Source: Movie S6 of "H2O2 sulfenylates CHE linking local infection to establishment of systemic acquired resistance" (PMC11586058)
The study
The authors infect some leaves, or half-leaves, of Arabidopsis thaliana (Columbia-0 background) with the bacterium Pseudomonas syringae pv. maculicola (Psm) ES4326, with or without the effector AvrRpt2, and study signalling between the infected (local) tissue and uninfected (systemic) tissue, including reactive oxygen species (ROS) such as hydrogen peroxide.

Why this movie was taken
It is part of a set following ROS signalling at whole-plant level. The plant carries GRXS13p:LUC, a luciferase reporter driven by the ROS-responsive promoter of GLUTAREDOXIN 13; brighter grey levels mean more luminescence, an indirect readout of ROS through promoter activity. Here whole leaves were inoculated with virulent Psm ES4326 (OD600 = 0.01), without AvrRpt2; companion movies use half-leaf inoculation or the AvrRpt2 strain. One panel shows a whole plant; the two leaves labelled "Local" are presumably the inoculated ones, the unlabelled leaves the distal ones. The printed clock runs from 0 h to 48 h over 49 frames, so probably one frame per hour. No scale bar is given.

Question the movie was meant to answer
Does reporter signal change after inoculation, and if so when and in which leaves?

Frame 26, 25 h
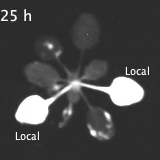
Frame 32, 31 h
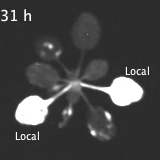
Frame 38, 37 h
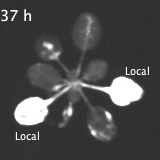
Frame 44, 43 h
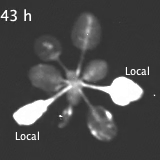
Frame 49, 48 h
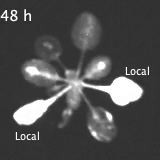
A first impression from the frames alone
Vein activation starts as an isolated distal-half focus, expands along the midrib within hours, then joins a separate basal streak. Seen: from about 38 h a faint glow lies along the basal midrib. By 45 h a compact focus sits in the distal half of the leaf nearer the narrowed blade. It elongates along the vein by 46 h, and by 48 h it is a club-shaped saturated zone that spills beside the vein and connects to the petiole. The opposite leaf makes a similar distal focus slightly later. The infected leaves showed the opposite polarity, lighting at the base first. Known: midribs contain xylem and phloem, and GRXS13 responds to ROS and to salicylic acid. Inference: a front entering through the petiole should not leave a quieter stretch behind it. Distal midrib cells may be more sensitive to a cue that has already arrived, or they may start a self-amplifying relay. Bacteria lodged in the vein could look the same. The notes report vein-centred distal activation in both virulent-strain plants and almost none in the AvrRpt2 plants, so strain dependence is worth testing.

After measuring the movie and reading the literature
Some distal leaf veins light up tip-half first
In two plants infected on other leaves with a virulent bacterium, three of six testable uninfected leaves switched on a stress reporter in their outer half before their base at every threshold tried, while the leaf singled out here had a faint base glow first and then a separate, much stronger outer spot; the cause, including spread of the bacterium to those spots, is untested.

An infected plant warns its healthy leaves, and the usual picture is a message entering each leaf through its stalk. This observation says one leaf lit from its outer half instead. The tests that would settle why (tagged bacteria, mock plants, leaf removal) cannot be run on these movies, so cause stays open.

The leaf named does have two active zones. A faint basal streak comes first, at 38-39 h; a distal focus then rises from almost nothing at 43-44 h and dominates, across a dimmer stretch that is not saturated at 44 h. By 48 h they merge. But which comes 'first' depends on the threshold: base at low ones, distal focus at high ones, whatever base position I chose. So 'starts as a distal focus' is too strong; 'a separate distal focus overtakes a faint base' is right. The opposite leaf is mainly base-first, with a distal spot at the same hour, not later.

Across the two virulent-strain plants, three of six testable leaves are distal-first (two with virtually one- or two-hour leads at most thresholds, one by 3-11 hours), two depend on threshold and one is base-first; a seventh is untestable. One of the three, the S6 top leaf, was missed by the reader; it starts at 36 h, when a step shared by both movies suggests a run or light change. AvrRpt2 plants show little of this apart from one small leaf, but the two strains were probably filmed in separate runs using independent transformants. I claim no strain effect.

Secondary infection is my leading reading, at about 45%. One S5 focus became an arc round a dim centre and another looks ring-like; those blades finished as bright as inoculated ones; the S6 left focus lies beside an older marginal spot joined to it by a ridge. Each clue rests on one or two leaves. Against it, the S6 top leaf was fast, vein-bound and reversible, and no older spot sat at that focus. A relay made by the plant itself gets about 30%; old damage and a hidden single front share the rest.

The paper uses these movies for earlier onset times only; the reporter images appear in no figure I viewed, and its bulk measurements stop at 32 h or earlier. The nearest paper opened images a jasmonate reporter in the first hours, moving out from the petiole. What is left as new is the late, distal-half centre in some leaves, within ten searches of openly licensed papers. Plating or imaging bacteria at a fresh focus would decide it.

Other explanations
(a) Plant-made relay or higher sensitivity of distal midrib cells to a cue already present (about 30%).
- For: S6 top is quick, vein-bound and reversible; no older spot sat at any of the 4 focus positions before 20 h; both small S6 leaves and the centre brighten together at 43-48 h.
- Against: polarity is not consistent (3 distal-first, 2 threshold-dependent, 1 base-first of 6 testable); ring or arc shapes in S5; marginal spot and ridge in S6 left. Needs removal of inoculated leaf, rbohD and SA mutants: not available.

(b) Old margin, hydathode or handling damage responding late, with no bacteria (about 12%).
- For: many leaves carry spots at 0 h; S6-left marginal spot; a faint bump (20) at the S5 lower-left focus at 24 h, ten hours before its rise, although that frame is brighter overall.
- Against: no bump at the S6 top, S6 left or S5 top foci before onset; S5 top's two old spots stayed in place.

(c) One base-to-tip front hidden by display limits, tilt, luciferin or the 36 h discontinuity (about 13%).
- For: weak basal signal does come first in S6 left at >15 and >25; S6 right and S5 lower-right are largely base-first; the left leaf's apparent length grows from 36 to 44 px at 44-48 h; S6 top starts at the shared step.
- Against: unsaturated dip at 44 h; S5 top distal lead of 3-11 h starting at 22 h, away from the step.

The reader's 'opposite polarity' of infected blades is not a matched comparison, because those blades hold the inoculum.

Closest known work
Nearest: PMC12830360 (opened by keyword; Gaikwad et al., Nat Plants 2026). Same: whole-plant luciferase imaging of systemic immune signalling in Arabidopsis, with vascular signal in systemic leaves. Different: jasmonate reporter, about 3-5 h, avrRpm1 ETI and not virulent DC3000, described from petiole outward. Left as new: late (22-48 h) distal-half centres with a ROS/SA-type reporter after virulent Psm, in part of the leaves.

PMC13491305 (opened by keyword): review of the above; no tip-first pattern in the passages read.

PMC7880685 (opened by keyword): GFP Pto DC3000 spreads along secondary veins after vein inoculation, more in ros1. Same: bacteria along veins. Different: same leaf, no defence reporter.

PMC8667384 (opened by keyword): lux-tagged Pst; discusses vascular migration and an apparent shift from mature to younger leaves, leaving local-inoculation tests to the future.

PMC8237631 (abstract in search only): mentions RBOH-dependent systemic ROS wave in phloem and xylem.

Alvarez et al. 1998, vein-associated systemic microbursts: recalled, not retrieved; a lead only.

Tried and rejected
- My first count of 4 of 7 distal-first leaves used a single threshold (40). With five thresholds and five base placements it falls to 3 robust of 6 testable, and S6 left becomes threshold-dependent.
- S5 small leaf as 'base-first': withdrawn, its baseline is spoiled by an old tip spot.
- Saturation as the cause of the gap: rejected at 44 h.
- Repeated frames: none; a shared step at 36 h was found.
- Long-standing spot at the same pixels: rejected for S6 left, S6 top and S5 top, with a positive control at 110-131; a faint bump at 24 h in S5 lower-left remains open. A nearby marginal spot and ridge were found in S6 left.
- 'Opposite leaf slightly later': rejected.
- Strain effect: cannot be claimed.
- Yu et al. 2013 sought under a guessed id, not available.

